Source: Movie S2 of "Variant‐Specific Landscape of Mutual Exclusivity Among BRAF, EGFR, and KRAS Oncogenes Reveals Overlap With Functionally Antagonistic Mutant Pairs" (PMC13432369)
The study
The authors survey which variants of these three oncogenes are found together or apart in tumours and cell lines, then switch on a second oncogene in cultured cancer cells that already carry one.

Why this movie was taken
PC-9 is a human lung adenocarcinoma line with its own EGFR exon 19 deletion (E746_A750del). Here a puromycin-selected, polyclonal PC-9 population carries a lentiviral, doxycycline-inducible BRAF V600E linked to GFP through P2A, and is treated with 1 µg/mL doxycycline. Green is GFP, reporting expression of the transgene; grey is phase contrast. Single panel, IncuCyte live imaging, stated interval 12 h, printed clock 0 to 6 days. The methods say doxycycline was added 24 h after plating; whether clock zero is that moment is not stated. Scale bar 400 µm; field 0.82 x 0.82 mm. A companion movie shows the same cells without doxycycline.

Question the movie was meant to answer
How do cell number, cell appearance and the green signal change over six days when BRAF V600E is induced in these cells, if at all?

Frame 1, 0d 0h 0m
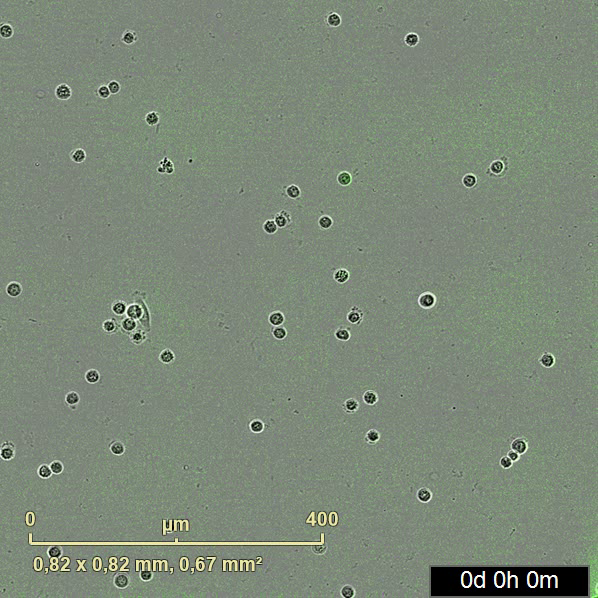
PC-9 cells live on signal from their mutant EGFR: the exon 19 deletion keeps the receptor active and feeds RAS-RAF-MEK-ERK and PI3K-AKT, driving growth and survival. BRAF V600E signals as a monomer, independently of RAS and largely insensitive to ERK's negative feedback on RAS. Doxycycline should therefore add a second, poorly restrained input to a pathway that is already on. The cells might gain proliferation, be unaffected, or suffer from excess ERK activity, which in other lung cancer lines can cause arrest or death. P2A yields GFP from the same transcript, so GFP reports transgene expression, not kinase activity, and a polyclonal population should vary in it.

At clock zero the population is sparse, about 45 to 50 cells, nearly all round, bright-rimmed and roughly 20 µm across, singly or in small groups. Only one cell, within a cluster, is clearly spread. Such rounding suggests cells that have barely attached, so clock zero probably lies near plating rather than 24 h later, although poor adhesion could look similar. A few cells have bubbled edges, and one is broken into lobes like an apoptotic cell, perhaps from handling. Only one cell shows distinct GFP, so the transgene is essentially off or not yet detectable; the faint diffuse haze is background.

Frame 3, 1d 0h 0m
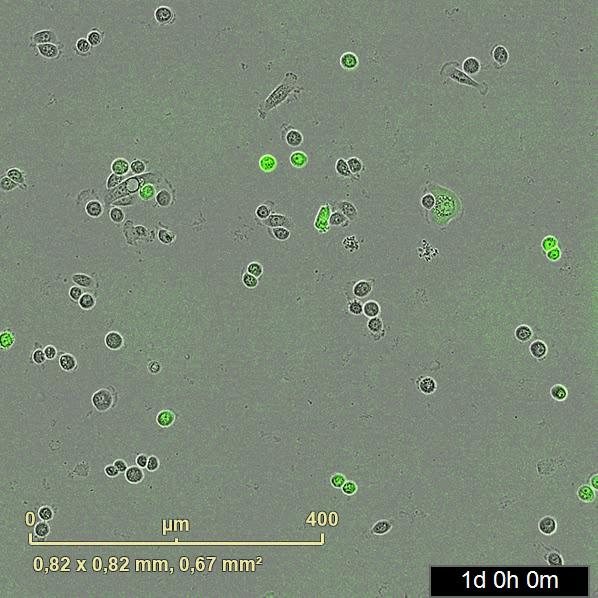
Doxycycline induction has become visible: many PC-9 cells now make the BRAF V600E-P2A-GFP transcript, with about six to eight GFP-positive cells at 12 h and around 15 of roughly 70 at one day. Intensities differ widely, probably reflecting different integration sites and copy numbers. One isolated cell, followed by its neighbours because the field shifts, was unlabelled at clock zero, GFP-positive at 12 h, and is now a bright matched pair, so it probably divided after induction. Early expression therefore does not block division at once. The pair and the higher count suggest growth, though the shift brings different cells into view.

Some cells spread or elongate, with or without GFP, so adhesion explains this better than BRAF signalling so far. One large cell has flattened and shows dim GFP. Two cells, both without GFP, have broken into fragments resembling apoptotic bodies.

GFP by 12 h suggests clock zero lies near doxycycline addition, weakening my earlier near-plating reading; the initial rounding may reflect slow attachment.

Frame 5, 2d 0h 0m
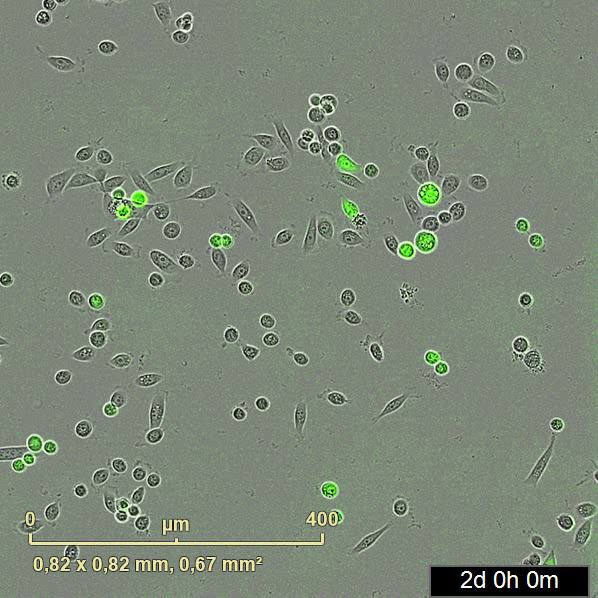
The PC-9 population is growing, but its transgene-expressing cells are starting to look different. Cell number rises from about 70 to roughly 140, one doubling in a day, probably mostly by division, although the shifting field adds error. About 25 cells are GFP-positive, still just under a fifth, so silent or low-expressing cells account for most of the gain. Two bright pairs, followed through neighbours and debris, apparently remain pairs for 24 h, hinting at slower division.

Many GFP-negative cells have flattened into ovals and spindles, though more than half are still round; among GFP-positive cells about seven in ten are round, and a few are spread. The difference is a tendency in few cells, not a clean split. Excess ERK signalling could weaken adhesion, but rounding also concentrates GFP and makes a round cell easier to score as bright.

The large flat GFP-positive cell apparently gave two spread cells by 1.5 days. Two swollen, round, bright cells, one with vacuole-like gaps, now occupy that neighbourhood, probably the same two. They could be entering mitosis, but stress or detachment is equally possible. Death is not clearly confined to GFP-positive cells.

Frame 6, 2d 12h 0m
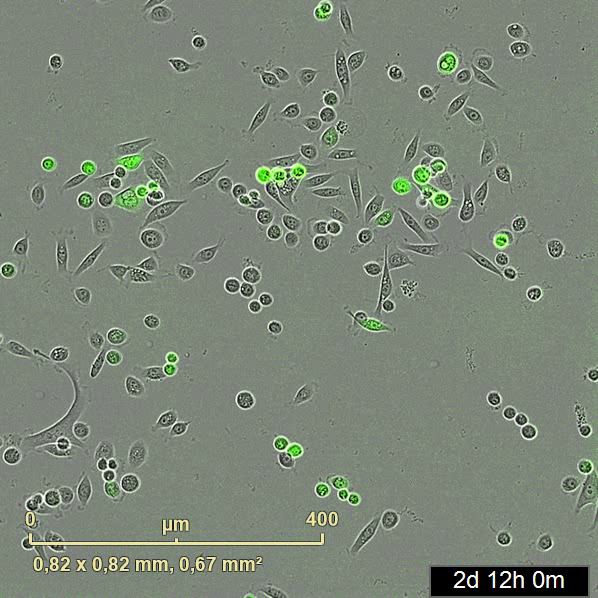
The PC-9 population keeps expanding, and its transgene-expressing cells are keeping pace. Cell number rises from roughly 140 to about 180, while GFP-positive cells go from about 25 to 35, so they still make up about a fifth. New induction could contribute, but some expressing cells are probably dividing: in the lower field, one or two GFP-positive cells are replaced by a group of four. The two swollen cells have also given way to several smaller bright round cells, which favours mitosis over terminal swelling. I therefore weaken my earlier hint of slower division.

A modest difference in adhesion persists. About half of the GFP-negative cells are spread, whereas roughly seven in ten bright cells are round, some apparently perched on flat neighbours. BRAF signalling could loosen adhesion, but several bright round groups cannot be followed, so drift or death would look alike. Rounding is not obligatory, since several GFP-positive cells, many of them dim, are flat or spindle-shaped.

One cell without detectable GFP has become enormous, a thin crescent-edged sheet well over 100 µm long, so extreme flattening does not require visible transgene expression. Fragmentation remains sporadic.

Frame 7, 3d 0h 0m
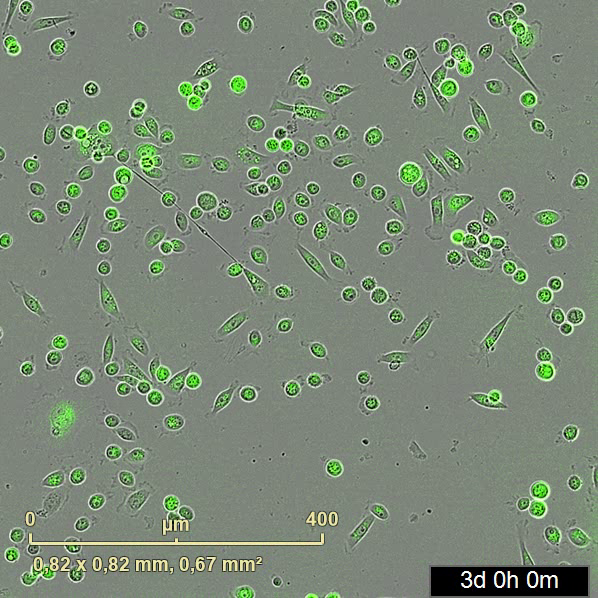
Almost every PC-9 cell now carries detectable GFP, up from about a fifth 12 h ago, and the whole distribution has moved. Bright cells have increased too: at the same displayed brightness they go from about 13 to 40, while the population grows only from about 180 to 230. A step this abrupt in nearly all cells is odd for a polyclonal line induced days ago. Late accumulation across a puromycin-selected population, or fresh doxycycline, could produce it. A plain increase in display gain should also lift the empty background, which stays level, but a lowered display floor remains possible. The uninduced companion shows no such cell signal at this time, so the dim GFP probably is induced transgene; only the timing and size of the jump are unsure.

Most neighbours cannot be matched, so the field may also differ. Rounding is commonest among bright cells, but nearly two thirds of dim cells are round too, so its link to transgene dose remains uncertain.

One vacuolated, spread cell is joined to a distant spindle cell by a thin, beaded process about 200 µm long, perhaps a stretched tail or an intercellular bridge. A thin, diffuse GFP-positive patch near the lower edge is probably a very flat or dying cell. Nothing suggests widespread death.

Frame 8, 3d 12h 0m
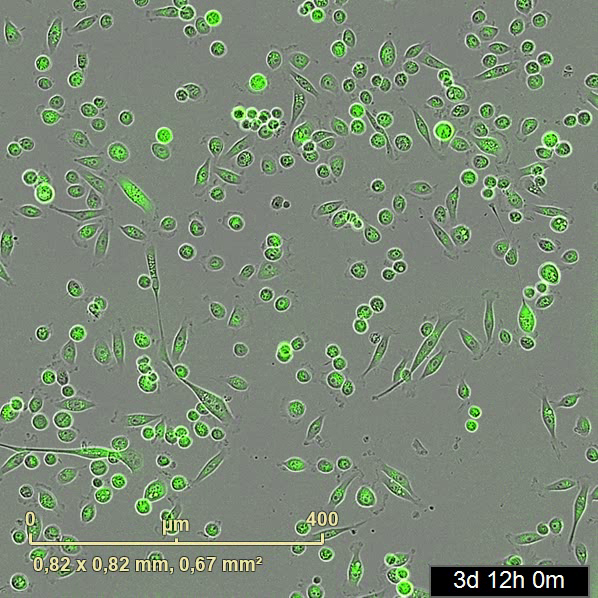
The PC-9 population is growing without slowing, from about 230 to 300 cells, and its cells are moving a good deal. Fixed debris has hardly shifted, so the field is essentially the same; most neighbours cannot be matched because the cells themselves crawl, or detach and resettle. A cell pair still joined by a thin process lies about 180 µm from the earlier vacuolated cell and its spindle-shaped partner, and may be the same pair. If so, persistence through such movement fits a retraction tail or an incomplete separation after division.

The dim GFP has lasted a second frame, so a one-frame exposure glitch is unlikely, but late induction and a lasting change in display floor remain possible. Strong expressers number about 45 to 50, against about 40 before, so they are keeping roughly in step with the population and not outgrowing it.

Long, spindle-shaped cells look more prominent, most with dim GFP. One bright cell is flat and elongated, further weakening the link between strong expression and rounding. High ERK activity can drive elongation elsewhere, but ordinary spreading could too. Widespread death is not evident.

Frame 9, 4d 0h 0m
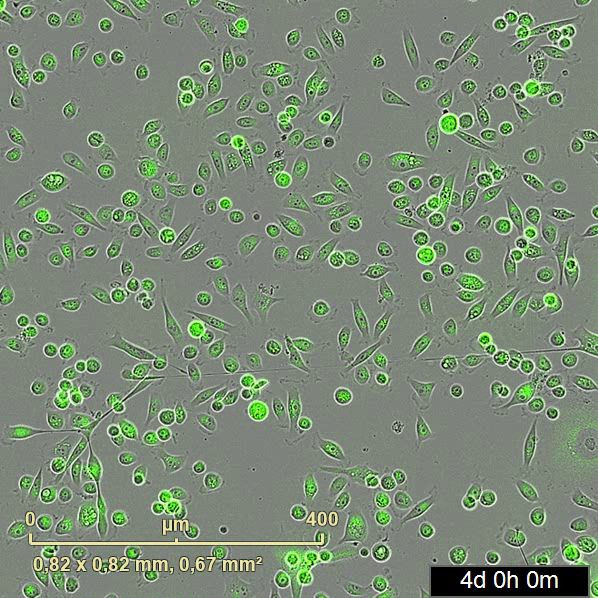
The PC-9 population is still growing under induction, from about 300 to 390 cells, and more cells have spread into ovals and spindles, so sustained transgene expression is not producing overt collapse. It is probably slowing growth, however: the uninduced companion started no denser and holds roughly 760 cells at this clock time. That is one field each, so the size of the gap is uncertain. Strong expressers have stopped keeping pace, at about 40 against 45 to 50 before, and only about half of them are round.

Adhesion and shape now vary more widely. Several GFP-positive cells meet through tapered processes at a branching junction, and a thin strand appears to run from there toward a spread cell nearly 600 µm away. Stretched tails or incomplete separations are likelier than one giant protrusion. One very large, thin patch of diffuse GFP surrounds a nucleus-like centre. It is probably an extremely flattened cell, resembling oncogene-induced senescence elsewhere, though GFP leaking from a dying cell is possible. Another bright cell near the lower edge is also broadly spread, so strong expression does not enforce rounding.

A few cells are vacuolated and several clumps of fragments are present, perhaps slightly more than before; death remains scattered.

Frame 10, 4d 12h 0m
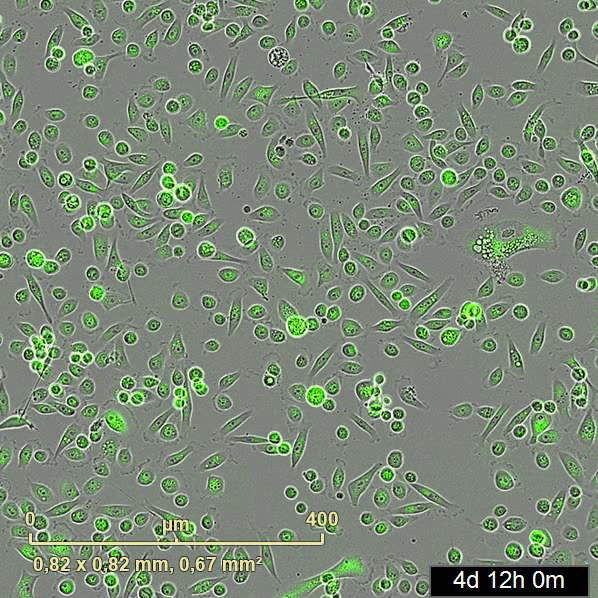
The PC-9 population keeps expanding under induction, from about 390 to 490 cells, but strong expressers do not join in: they number about 30, mostly round, against about 40 before. They may divide less, be lost, or dim as cells spread.

A few transgene-expressing cells are very large, flat or vacuolated. One GFP-positive cell, well over 100 µm long, has a visible nucleus and one side packed with vacuoles. I cannot match it to the earlier giant patch, which is no longer where it was, but it shows that extreme flattening does occur in expressers. In PC-9 cells, inducing mutant KRAS causes vacuolation with macropinocytosis (PMC4478584), so the same route is plausible here; failed division, senescence-like stress or degeneration could also explain it. Large, flat and vacuolated cells also appear in the uninduced companion, so this shape alone is not a BRAF effect. A rounded, foamy cell with little GFP here points the same way. Two other strong expressers are broadly spread, one near the lower edge probably persisting from before.

The branching junction and its long strand are gone, so those links were temporary, and death remains scattered.

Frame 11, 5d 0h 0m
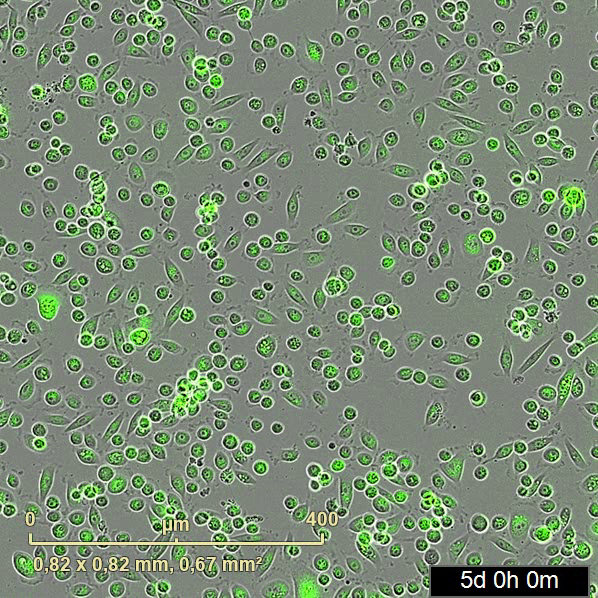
Many PC-9 cells have drawn in and rounded up, reversing part of the earlier spreading, while the population has still grown, from about 490 to 580 cells. About two thirds of cells are now round, against half 12 h ago. Spindles are scarcer, and many compact cells are ringed by fine fringes that look like retraction fibres, so they have probably pulled in from a spread state without fully detaching. Dim cells round as much as bright ones, which argues against a simple link to transgene dose. The uninduced companion, already denser, stays mostly spread at this clock time, which argues against crowding. Sustained ERK signalling could loosen adhesion, but handling or cooling of this well could also round cells together.

Round cells, several strongly GFP-positive, now gather in piled clumps, the largest of about 15 to 20 cells. Uninduced cells pile up in the same way, so clumping belongs to the line itself. Strong expressers, about 35, still include a few broad, flat cells and one with large vacuoles. The giant vacuolated cell and most neighbours cannot be matched, so loss, movement and a changed field remain indistinguishable. Fragmented cells are scattered, without widespread death.

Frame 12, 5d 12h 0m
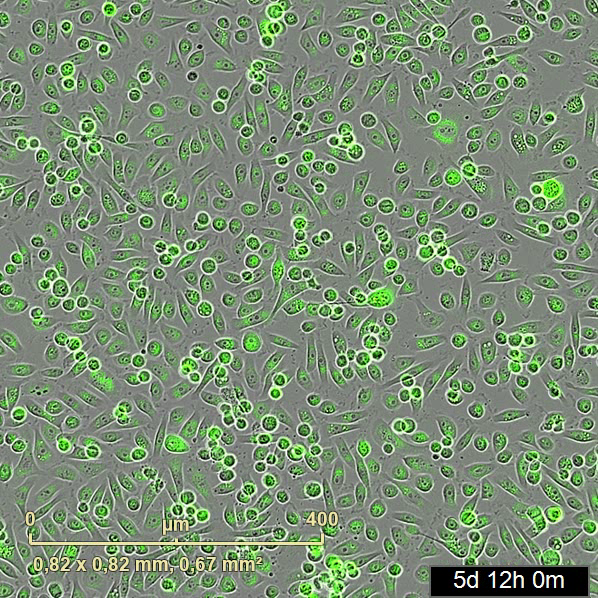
Most PC-9 cells have spread again, so the rounding at five days was temporary: the round fraction falls from about two thirds to about four in ten. Spindles, ovals and polygons once more dominate, and flattened cells fill much of the space left open 12 h ago. Recovery this fast, with transgene expression continuing, fits a passing disturbance such as handling or cooling. It weakens my suggestion that sustained ERK signalling was loosening adhesion across the population.

Growth continues, from about 580 to roughly 760 cells, a number the uninduced companion reached at about four days. Scattered round pairs are compatible with division, but not diagnostic.

Strong expressers remain a small minority, about 35 to 40 cells or one in twenty. Many still sit in round clumps, including one at the lower edge, while several are unusually large: one broad and smooth-edged, another thin and ragged around a nucleus-like centre. Such flattening could reflect oncogenic stress in a few cells, but the population shows neither general arrest nor widespread death. The lag behind uninduced cells therefore looks like slower net growth, not a halt.

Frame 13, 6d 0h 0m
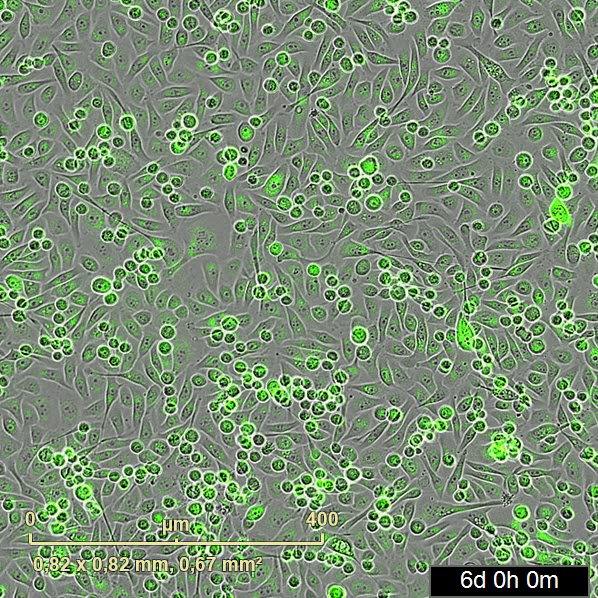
PC-9 cells have now grown into a nearly continuous layer, with doxycycline-induced expression still present and no collapse. I estimate about 950 cells, up from roughly 760; the clumps make this rough. Against about 50 at the start, that is a little over four doublings, or roughly 34 h each, if the field is representative. BRAF V600E induction is therefore compatible with sustained growth in this mixed population, but not with full-speed growth: the uninduced companion went from about 40 to at least 1,300 cells, and passed this density between four and four and a half days. One field each, with no doxycycline-treated GFP-only control, leaves the cause and size of the lag open.

Spread cells meet edge to edge, while more round cells sit in chains and clumps, apparently on top of them. Clumps are larger still without doxycycline, so density and the line's weak adhesion explain them better than BRAF. The flat cells look dimmer, probably because they are thinner, although lower expression is possible.

Strong expressers are still only about 35, mostly round. A few are large and spread or tapered, and one very broad cell has only dim GFP, so flattening does not track transgene level closely. Fragmented cells remain scattered.

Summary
PC-9 cells already signal through mutant EGFR; doxycycline adds BRAF V600E, which drives MEK-ERK without needing RAS. GFP reports the transgene, not ERK activity. At clock zero about 50 mostly round cells were present, one distinctly GFP-positive. Expression was visible by 12 h and reached about a fifth of cells by one day, very unevenly, as expected of a polyclonal line. Through 2.5 days GFP-positive cells kept pace with the population. At 3 days nearly every cell became at least dimly positive and bright cells tripled, through late induction or a changed display floor. From then on strong expressers stayed at roughly 30 to 50 while the population grew from about 230 to 950. A few enormous flat or vacuolated cells appeared from 2.5 days on. Many cells rounded at 5 days and had respread by 5.5. By 6 days the cells formed a nearly continuous layer, with scattered fragmentation but no collapse.

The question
Largely, with the uninduced companion. Under doxycycline, cell number rises about nineteenfold (0 and 6 days), just over four doublings of about 34 h. Without it, a field starting with about 40 cells reached roughly 760 by 4 days, when the induced field held about 390, and at least 1,300 by 6 days. Induction therefore goes with slower net growth, by about a day and a half, but not with arrest or mass death. Cells change from round to spread in both; induced cells look rounder from 3 to 5 days. GFP appears by 12 h, is heterogeneous, and becomes widespread at 3 days, a jump of uncertain size; uninduced cells show none until weak signal in dense clumps at 5.5 to 6 days. These are single fields, without a doxycycline-treated GFP-only control or a measure of ERK activity.

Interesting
First, growth falls behind the companion mainly after 3 days, when nearly all cells carry GFP. Excess ERK signalling could slow division; induced mutant KRAS lowers PC-9 viability (PMC4478584), whereas stable polyclonal BRAF V600E did not clearly change PC-9 proliferation (PMC8683498). Confidence in the lag is moderate, in the cause low. Replicate wells, a GFP-only line and low-dose MEK inhibition would test it.

Second, strong expressers fell from about one in six cells at 3 days to one in twenty-five at 6. They may divide less or be lost, or GFP may dim as cells spread. Confidence is moderate for the fall, low for selection. Sorting GFP-high and GFP-low cells and tracking lineages would separate these.

Third, huge, flat or vacuolated cells and piled round clumps look like oncogenic stress, yet both also occur without doxycycline, and one giant cell at 2.5 days had no visible GFP. They probably belong partly to the line itself. Whether BRAF makes them commoner needs counts in both conditions, with senescence markers and dextran uptake.

